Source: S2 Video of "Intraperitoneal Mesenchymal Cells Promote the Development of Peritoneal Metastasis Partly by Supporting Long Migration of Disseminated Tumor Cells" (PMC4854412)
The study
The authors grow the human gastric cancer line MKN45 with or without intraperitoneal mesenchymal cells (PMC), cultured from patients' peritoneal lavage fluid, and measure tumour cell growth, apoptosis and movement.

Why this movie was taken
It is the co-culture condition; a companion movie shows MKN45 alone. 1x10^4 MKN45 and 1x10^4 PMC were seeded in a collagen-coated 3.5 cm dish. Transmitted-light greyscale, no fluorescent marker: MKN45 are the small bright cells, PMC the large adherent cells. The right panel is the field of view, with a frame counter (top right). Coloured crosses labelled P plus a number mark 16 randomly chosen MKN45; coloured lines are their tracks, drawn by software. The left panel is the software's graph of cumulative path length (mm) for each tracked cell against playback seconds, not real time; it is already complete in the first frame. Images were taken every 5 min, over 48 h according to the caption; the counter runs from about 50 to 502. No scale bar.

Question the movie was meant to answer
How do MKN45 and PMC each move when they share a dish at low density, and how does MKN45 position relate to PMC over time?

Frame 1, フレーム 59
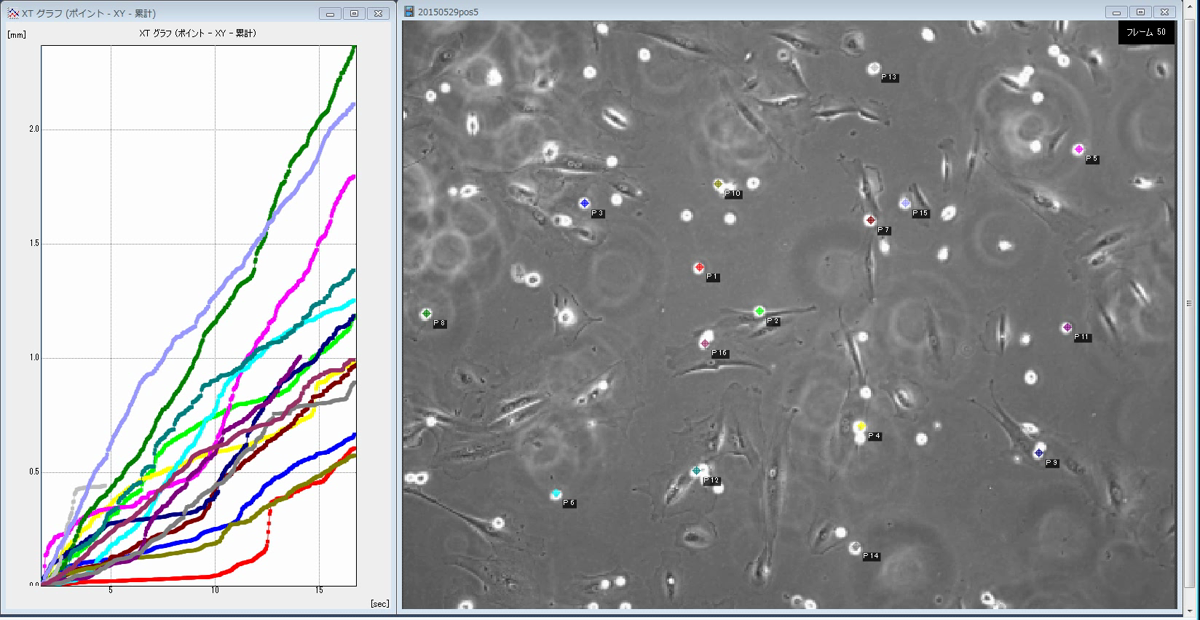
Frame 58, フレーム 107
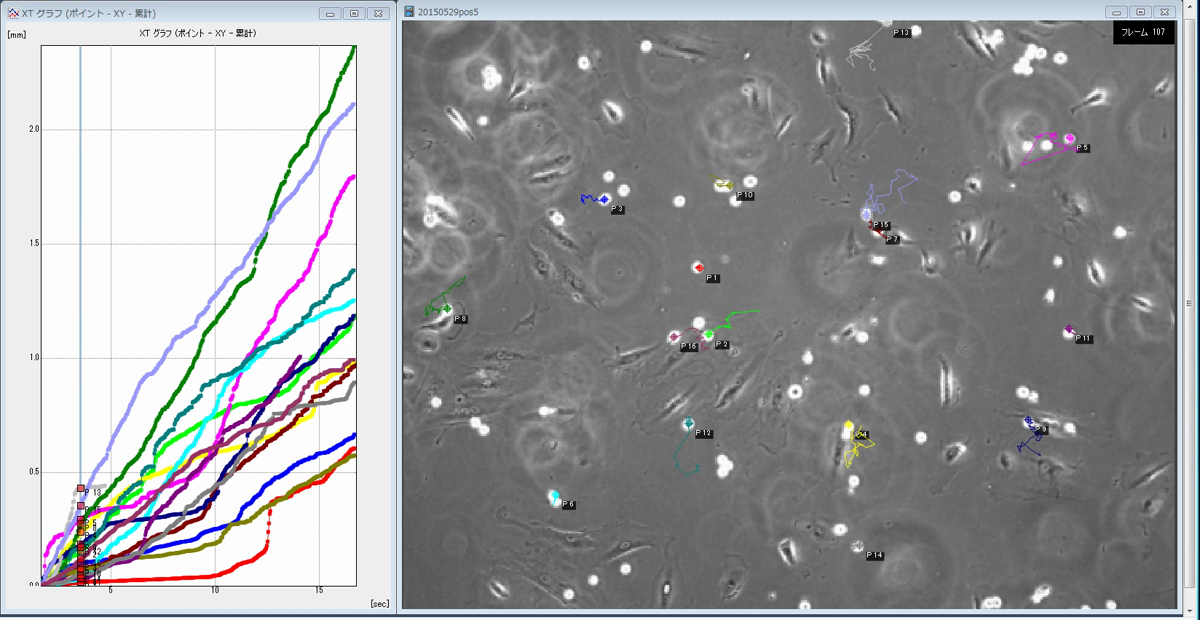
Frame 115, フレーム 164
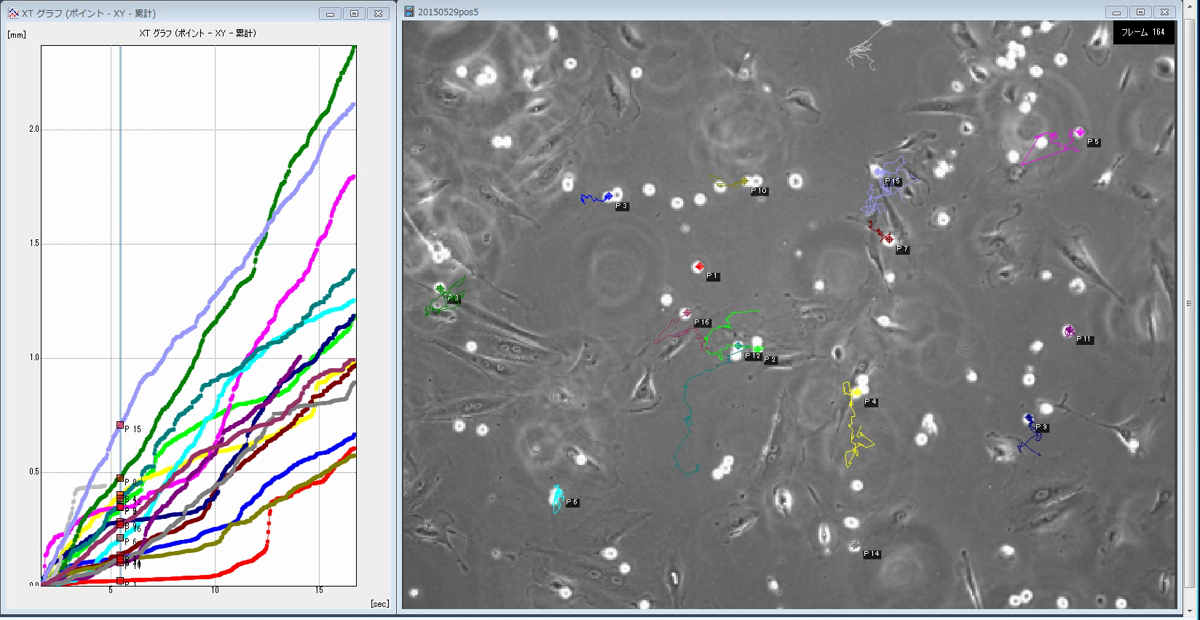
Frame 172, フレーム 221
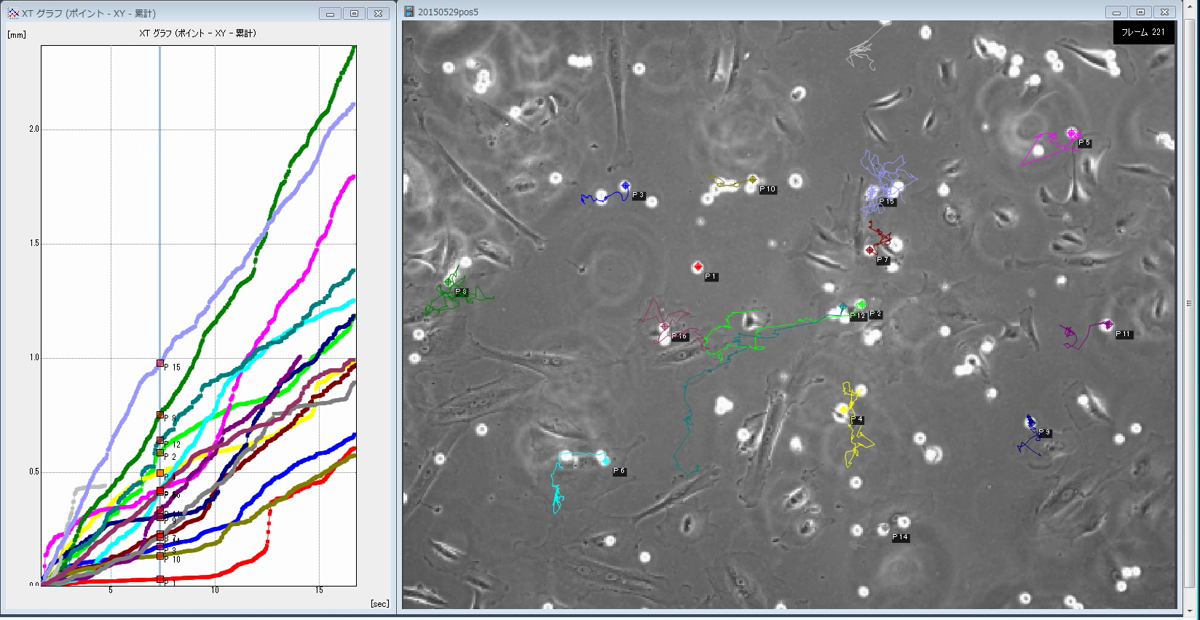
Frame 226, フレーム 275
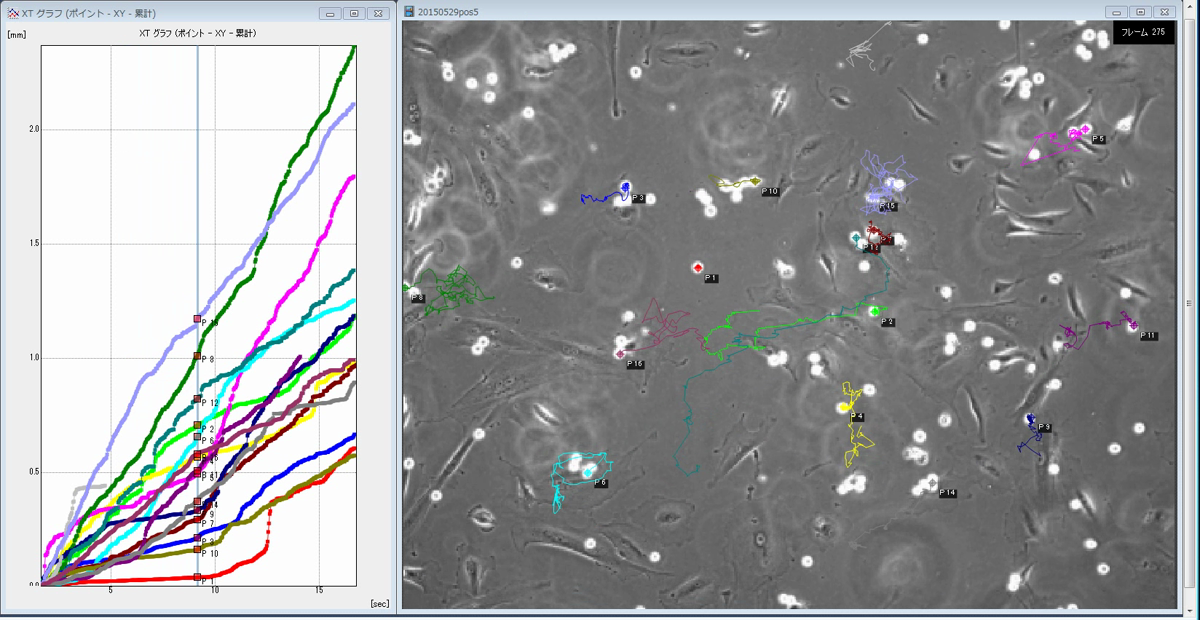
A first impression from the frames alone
Straight jumps that follow doubling or enlargement of the tumour cell. Three marked cells each moved about 0.1-0.2 mm nearly straight within 10-30 minutes, leaving an empty site, just after the blob became two-lobed or larger. P1 and P4 had been almost still for many hours before. Reduced matrix adhesion in mitosis is known from other cells, so division-coupled release, drift and resettling is a plausible dispersal step (inference). Similar jumps occur in the companion dish without PMC, so it is probably an intrinsic MKN45 behaviour. Collision with a floating cell is the main alternative.

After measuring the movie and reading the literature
Some dividing tumour cells drift off as pairs
Four stomach cancer cells in two dishes became two-lobed and were shifted about 0.1 to 0.2 mm within half an hour before resting again, but such long hops followed only about 1 in 20 doublings and undivided cells made them too.

The causal step cannot be tested here: there is no nuclear label, no measure of flow and no block of division. What can be tested is whether cells that become pairs then leave their sites.

MKN45 sit on the dish as loosely attached round cells. P1 stayed at one site for about 27 hours, became two-lobed at frame 324 and ended about 0.13 mm away by frame 332 with its site empty. P5 turned two-lobed in frame 5 and was gone in frame 6. P4 fits less well: one of two touching cells left, about 0.07 mm, and the other stayed. The stage did not jump.

The companion dish has no mesenchymal cells to pull. There P6 and P12 made the same kind of hop on a clear background, and P12's pair moved like a free cell in the same frames. That gives four clean long hops in two films, three of them noticed because they jumped.

On review I took 20 clear doublings from the automatic list and applied one rule to them and to single cells. Sites were lost within 8 frames after 3 of 5 companion doublings against 30 of 368 single-cell windows (p=0.006), and 6 of 15 against 105 of 857 in the main film (p=0.007). The area ratio of 1.13-1.56 is that of one cell splitting rather than a second cell landing.

Several results cut the claim down. Only 1 of the 20 (P6) went 0.1 mm or more; most lost sites are small shifts, which a turning pair can produce, and some lay beside moving mesenchymal cells. My choice was not blind, and windows from one cell are not independent. The stricter automatic test was positive in the companion (3/23, p=0.008) but not in the main film (3/53, p=0.15). At least six undivided companion cells also left their sites, so division is not necessary; 11 of 20 doublings held, so it is not sufficient. P1 touched mesenchymal processes beforehand.

The source paper already says some MKN45 'detached and flew away', perhaps by convection, and plots the straight steps in Fig 4A, without mentioning division in the passages read. PMC8124513 reports that most floating cells in other carcinoma lines arise during or shortly after division and can reattach; myeloma daughters do something similar. This is a modest MKN45 example of a known behaviour. Its practical point is that passive hops are counted as migration.

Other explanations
Collision with a floating cell: about 10% for the clean cases. Floaters land and leave (companion frame 379), but area rises 1.1-1.5 times and no arrival is caught; a hit between frames is possible. P3 (1.56 times) is the weakest. It may explain departures of single cells.
PMC pull or push: about 15% as main cause for P1. PMC lay against P1 repeatedly in frames 275-322 and the pair passed PMC at 328-329. Excluded only in the companion.
Flow alone, division incidental: about 20%. At least 6 undivided companion cells, and main-movie cells resident 142 and 202 frames, left too, so division is not necessary.
Stage shift or dropped frames: not supported. Tracker relabelling: excluded for P1, P5, P6, P12, where the bright body moves; P4's marker leads and lags.

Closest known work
Nearest: PMC8124513 (opened). Time-lapse of C33a and SW620: 'the majority, if not all of the floating cells, were produced during or shortly after cell division', one or both daughters detach, and floating cells reattach. Same: division-linked release and resettling in carcinoma lines. Left as new: MKN45, and a still-joined pair followed over a measured hop.
PMC11057410 (opened): half of INA-6 myeloma divisions on hMSC release one daughter that rolls for a median 2.5 h and readheres; mitotic arrest lowers adhesion. Differs: one daughter rolls; here the pair moves together, also without stroma.
PMC5505699 (passages opened): mitotic deadhesion; no drift.
PMC6137025 and PMC10165398: abstracts only.

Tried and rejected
First blob measurement returned nothing, rewritten. Automatic following of P12 failed, so P12 rests on images. The departure list is full of merges in clusters and was not used as a count. The automatic doubling list mixes in elongations, PMC contacts and dividing PMC; its main-movie result was negative (p=0.15) and is reported. The floater track failed and counts of transient blobs were not used. Curated test added on review.

